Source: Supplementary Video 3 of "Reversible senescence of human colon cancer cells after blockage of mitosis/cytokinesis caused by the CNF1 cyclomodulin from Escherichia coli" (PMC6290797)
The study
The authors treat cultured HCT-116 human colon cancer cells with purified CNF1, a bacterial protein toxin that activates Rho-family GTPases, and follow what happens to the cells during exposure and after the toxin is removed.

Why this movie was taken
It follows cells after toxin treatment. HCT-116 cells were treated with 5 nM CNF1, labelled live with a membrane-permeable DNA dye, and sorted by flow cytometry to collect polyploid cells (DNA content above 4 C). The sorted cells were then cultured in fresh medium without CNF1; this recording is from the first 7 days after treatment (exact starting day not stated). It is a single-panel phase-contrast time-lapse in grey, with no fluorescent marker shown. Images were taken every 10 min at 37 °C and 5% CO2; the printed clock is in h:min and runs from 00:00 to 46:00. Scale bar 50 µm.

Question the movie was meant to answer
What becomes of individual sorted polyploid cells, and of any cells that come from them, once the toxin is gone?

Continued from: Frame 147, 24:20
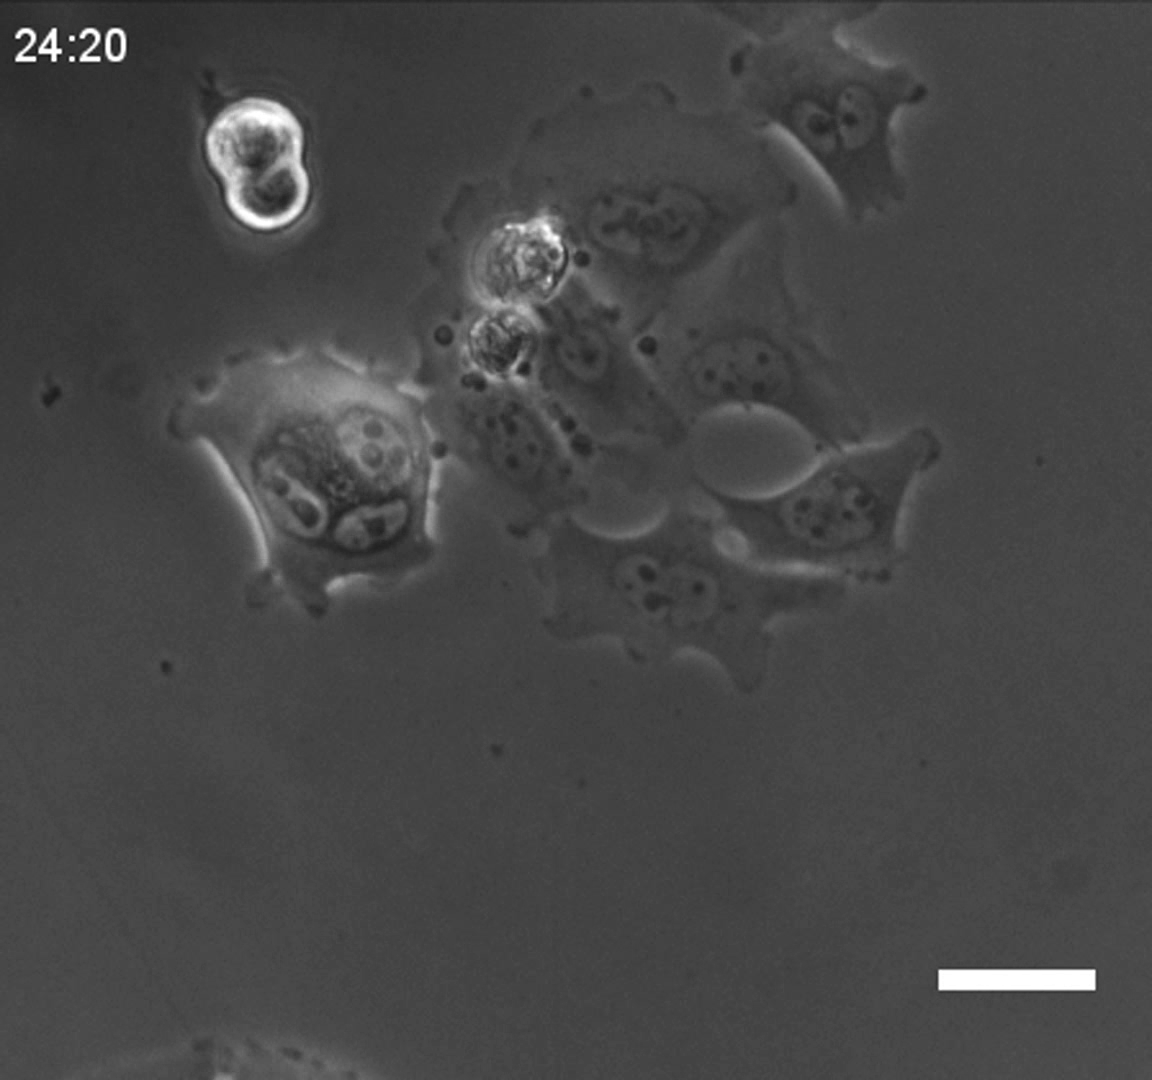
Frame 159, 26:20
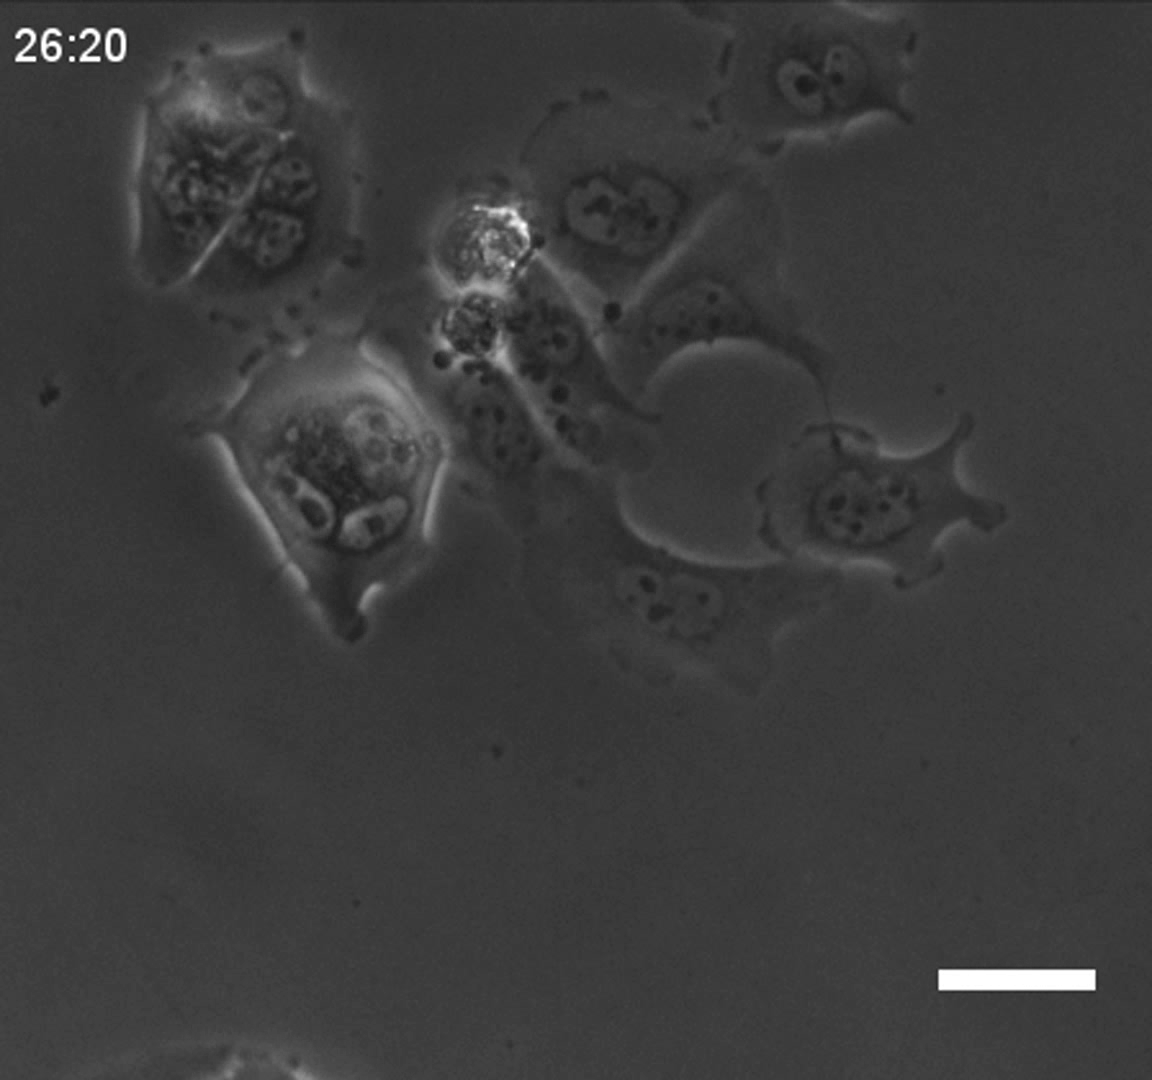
The rounded descendants of the tripolar division leave mitosis and re-adhere, rebuilding many nuclei. A ruffling skirt spreads around them by 25:10–25:20, and from 25:30 several separate nuclear profiles emerge, with nucleoli in some, fitting envelope reassembly around scattered chromosome groups. A straight bright border appears between 25:40 and 26:00 close to the line of the earlier groove, with two nuclei on one side and a crowded nuclear cluster on the other. It is therefore more likely the junction between two multinucleate daughters than a fold in one cytoplasm, although abscission is not resolved. The separate upper nucleus, visible from 25:30 where the dark process had respread, probably belongs to the smaller cell's progeny.

Meanwhile, the oval gap widens as one of the diamond-shaped cell's daughters pulls away from its sister, the lower flat cell, and ruffles at several edges. The upper neighbour stays linked by a thin tail, consistent with actomyosin contraction against remaining adhesions. The giant ruffles toward the respread group but remains in multinucleate interphase.

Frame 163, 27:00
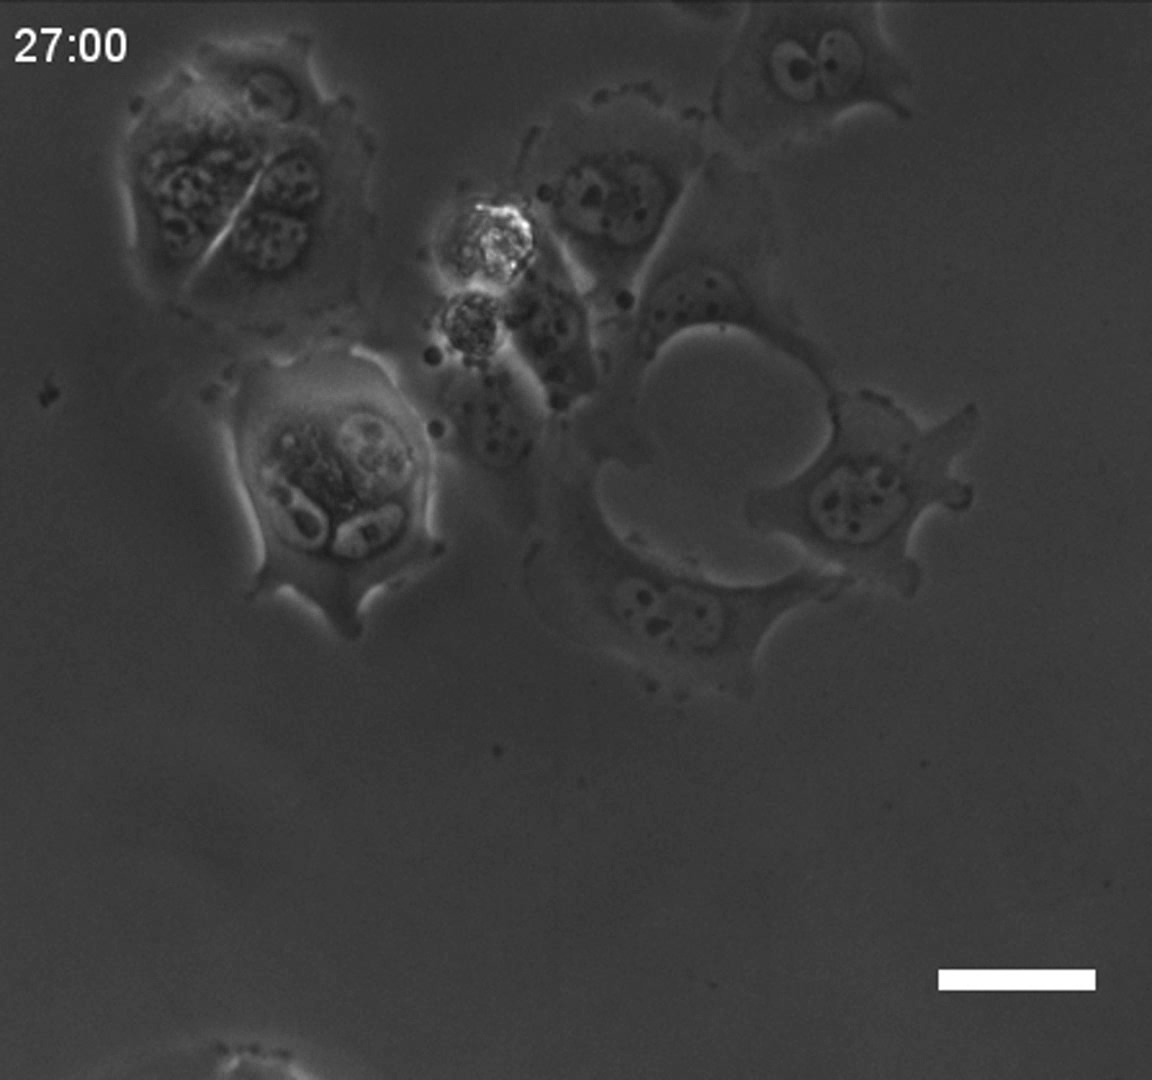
The multinucleate giant remodels its adhesions without entering mitosis. It loses its long rear point by 26:30 and its outward-facing corner by 26:40, becoming more compact, then re-extends short corners with concave edges between them by 27:00. Such quick turnover fits local detachment and actomyosin contraction followed by renewed protrusion. Its separate nuclei keep their nucleoli throughout.

The tripolar division's descendants continue rebuilding interphase nuclei: within the crowded cluster, rounded profiles with nucleoli become easier to separate. The straight border persists and the cytoplasm on its two-nucleus side spreads, which favours a junction between two multinucleate daughters over a transient fold, although it does not prove abscission.

The angular cell beside the refractile bodies withdraws its long process, mainly from 26:40, and thickens into a compact, dark shape with its nucleus still visible, so it is contracting rather than clearly rounding. Around the oval gap, the diamond-shaped cell's daughter broadens its contact with the upper neighbour and meets the lower one again, while the gap extends toward the cluster. The two refractile bodies do not recover.

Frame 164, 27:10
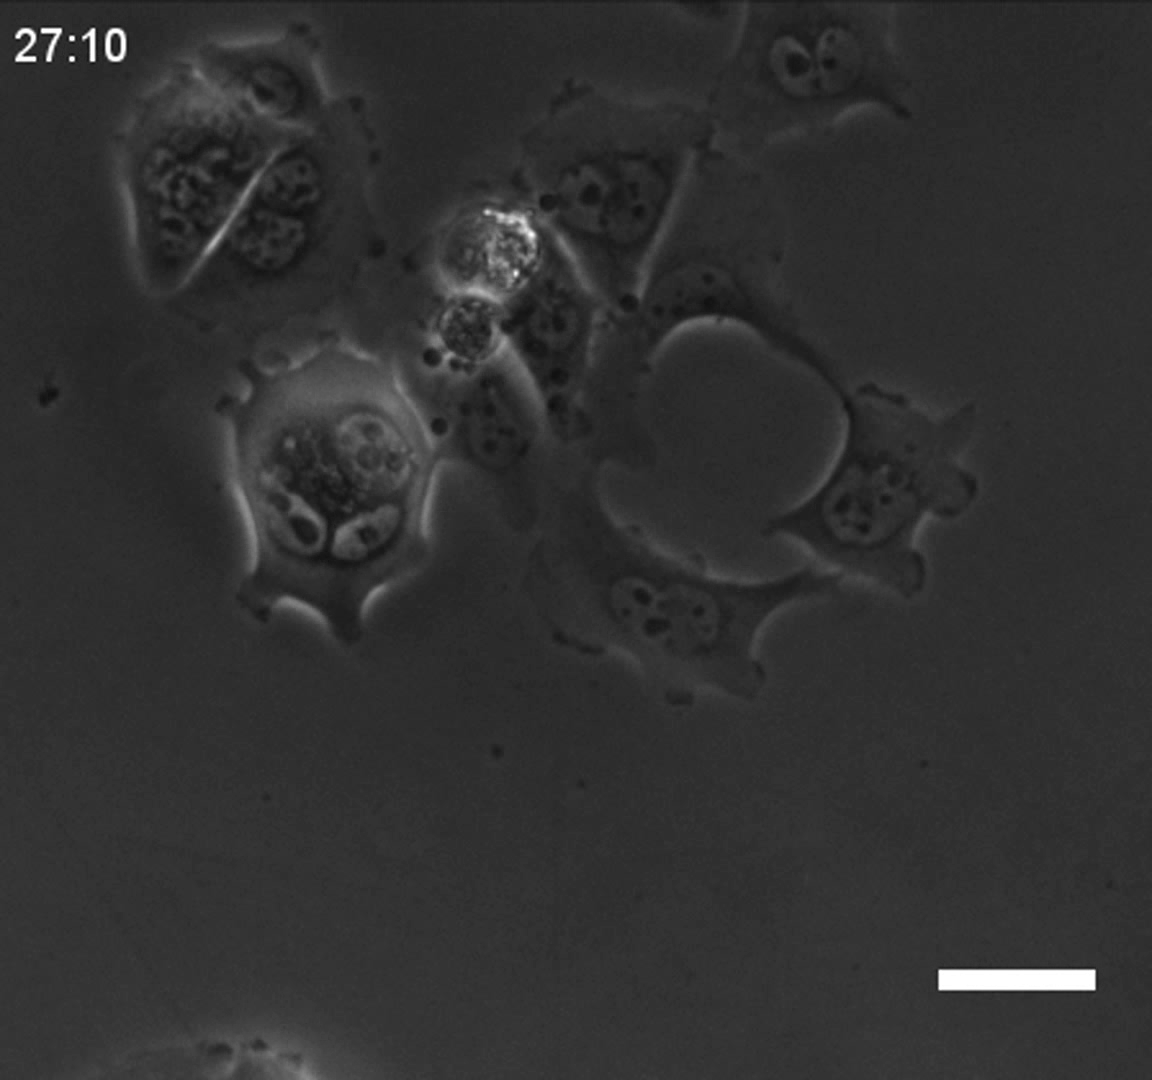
No cell enters mitosis or divides in these 10 minutes; the changes are edge retraction and ruffling by interphase cells. The tripolar division's descendants keep their straight border and their separate nuclear groups, and the upper single-nucleus cell lies beyond a visible margin. Their outlines look crisper, but overall contrast rises by about a quarter between these two frames, so a focus or illumination change explains this and it adds little evidence for separate cells. Abscission still cannot be seen.

The diamond-shaped cell's daughter pulls its broad protrusion into the oval gap back to a narrow point, leaving a smooth concave edge, probably local adhesion loss followed by actomyosin contraction. The multinucleate giant shifts its corners again and ruffles at its upper edge, with nuclei and nucleoli intact. The two refractile bodies do not recover.

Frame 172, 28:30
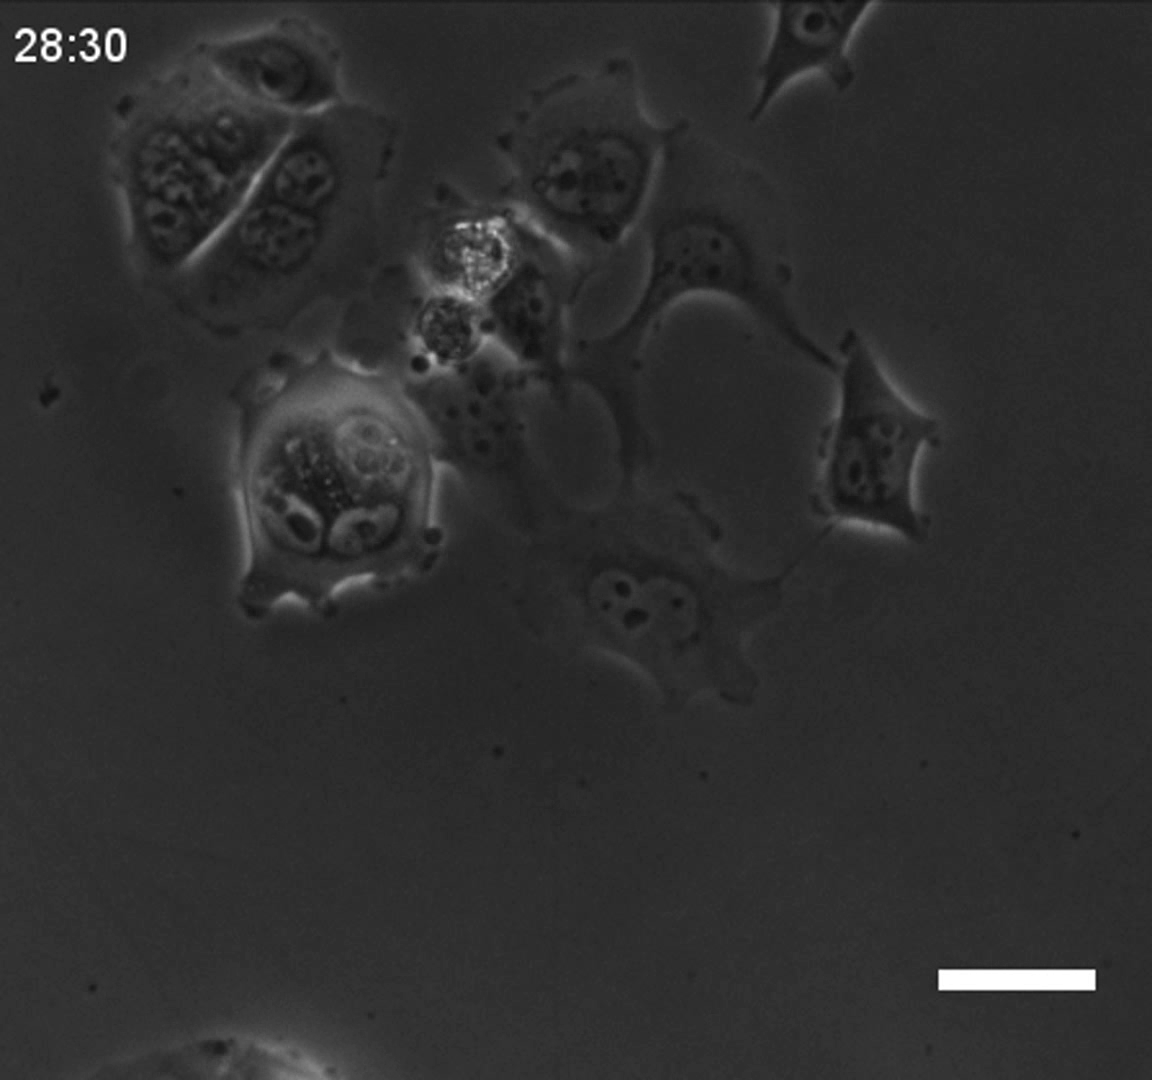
The cells stay in interphase and pull away from one another, with no mitotic rounding or division. The diamond-shaped cell's daughter retracts from its sister, the lower flat cell, first: their bridge thins to a fine thread by 27:40, and the daughter then contracts into a compact, concave-edged body still tethered at both ends. The cluster's upper flat cell withdraws its pointed rear mainly after 28:00, while new oval gaps open between neighbouring sheets. The isolated binucleate cell above the cluster breaks contact by 27:40 and narrows into a tailed, migratory shape as it crawls toward the edge of the field. Together these fit rear detachment and actomyosin tension acting on few remaining adhesions; persistent CNF1-driven Rho activity cannot be judged.

The tripolar division's descendants keep their straight border, now visible for over two hours, and a bright margin develops between the crowded-nuclei cell and the upper single-nucleus cell, strengthening the separate-cell reading. The giant exchanges its lower point for short corners, its several nuclei and nucleoli intact. The two refractile bodies do not respread.

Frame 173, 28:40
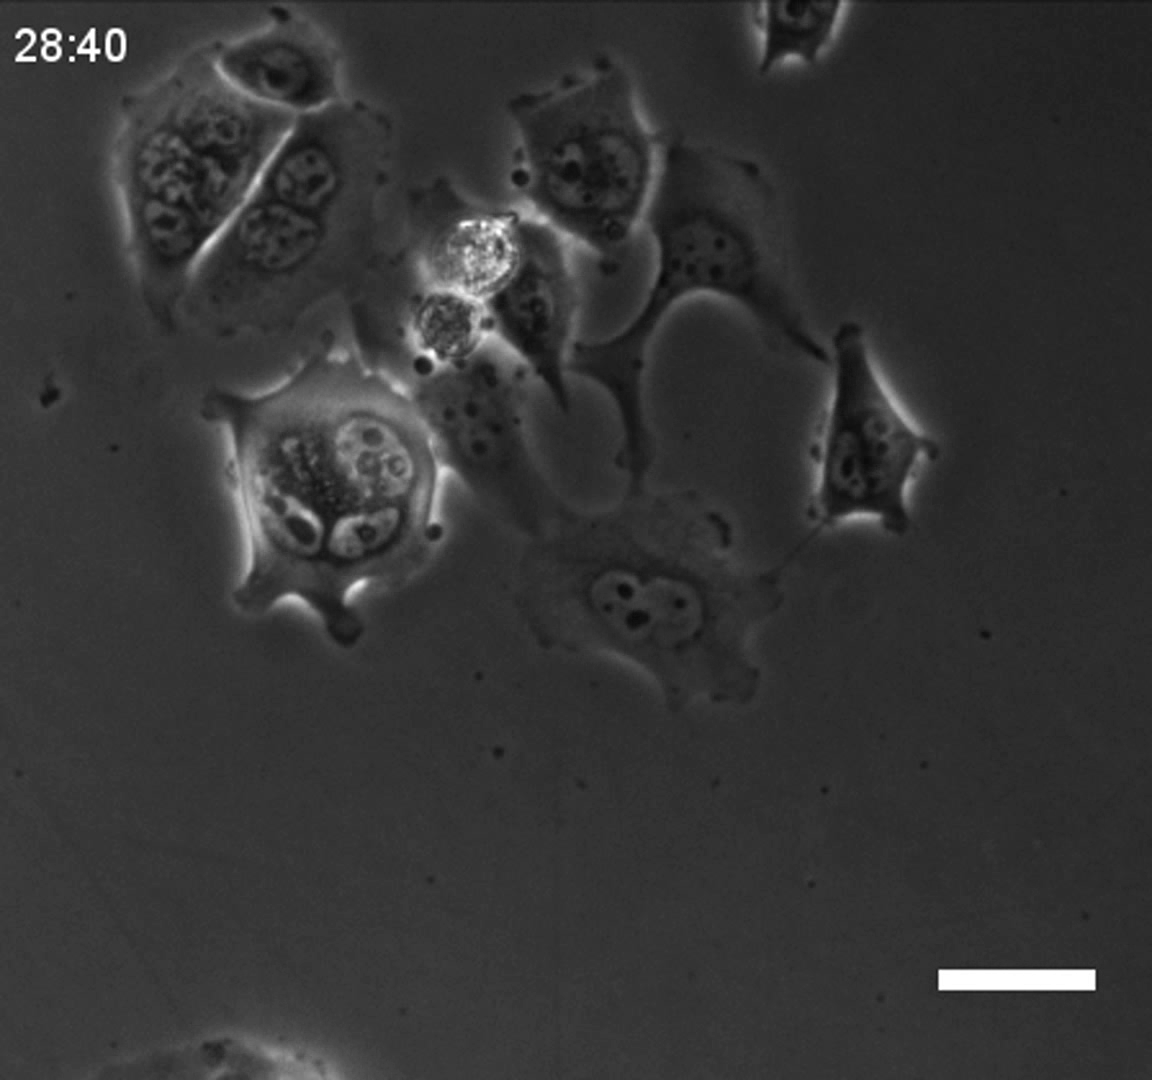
The cells remain in interphase and remodel their edges, with no mitotic rounding or division. The multinucleate giant pushes out an outward-facing upper corner and a blunt lower foot in 10 minutes, with concave edges between them. Rapid protrusion and new attachment, pulled taut by actomyosin, would produce this. Its nuclei stay intact, and the upper one shows several nucleoli.

Elsewhere the angular cell beside the refractile bodies tapers to a sharp point, and the diamond-shaped cell's daughter stays contracted between its two tethers. The isolated binucleate cell is now largely out of the field, so its later fate cannot be followed here. Many cell bodies look darker and thicker at once, but contrast jumps by nearly 40% between these two frames, so refocusing explains this better than a shared contraction of the culture.

The tripolar division's descendants keep their straight border and separate nuclear groups. The two refractile bodies are unchanged.

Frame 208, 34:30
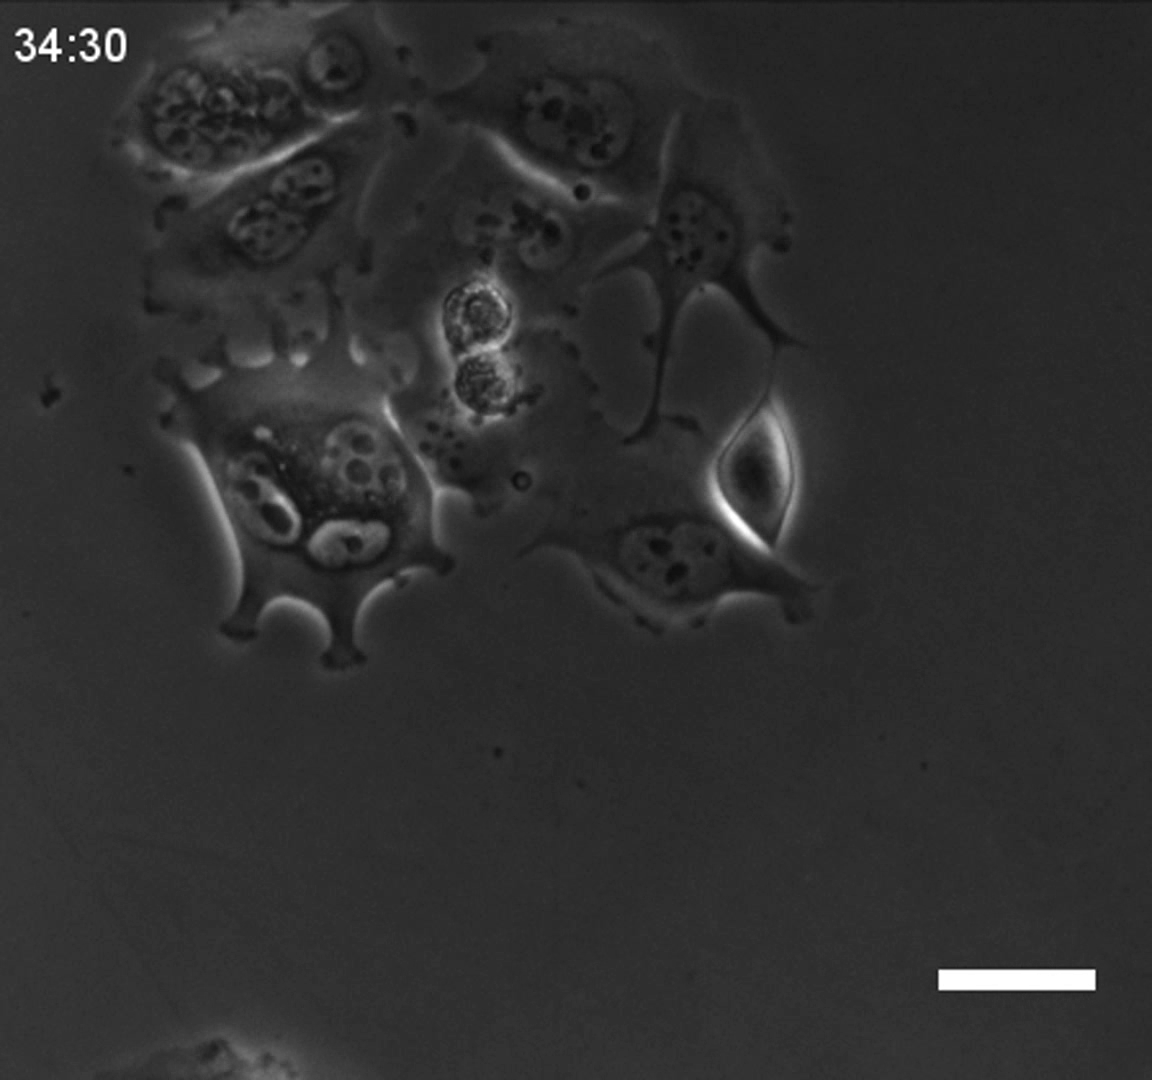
One of the diamond-shaped cell's daughters appears to be rounding for mitosis, about 28 h after it formed. It first reverses its contraction, spreading with nucleoli visible until 34:00. By 34:30 it is a thick, phase-bright spindle shape drawn between two fine attachments, its nucleus no longer resolved, as expected when adhesions disassemble and the cortex tightens. No chromosome plate is visible, so simple contraction remains possible. Its sister, the lower flat cell, stays spread with one bilobed nucleus.

The tripolar division's descendants keep their straight border for over eight hours, though it tilts as they crawl. The crowded-nuclei cell thickens around 32:30–33:40 and then flattens again without losing its nuclei, so this was contraction, not mitosis. The upper single-nucleus cell loses its bright boundary with it by 34:30, which weakens my separate-cell reading; overlap, thinning or fusion could explain this.

The angular cell respreads from about 30:40, exposing an irregular, perhaps lobed nucleus. The giant stays in multinucleate interphase, its upper margin scalloped between small adhesions. The two refractile bodies shift together without spreading, probably dragged by neighbours, consistent with corpses.

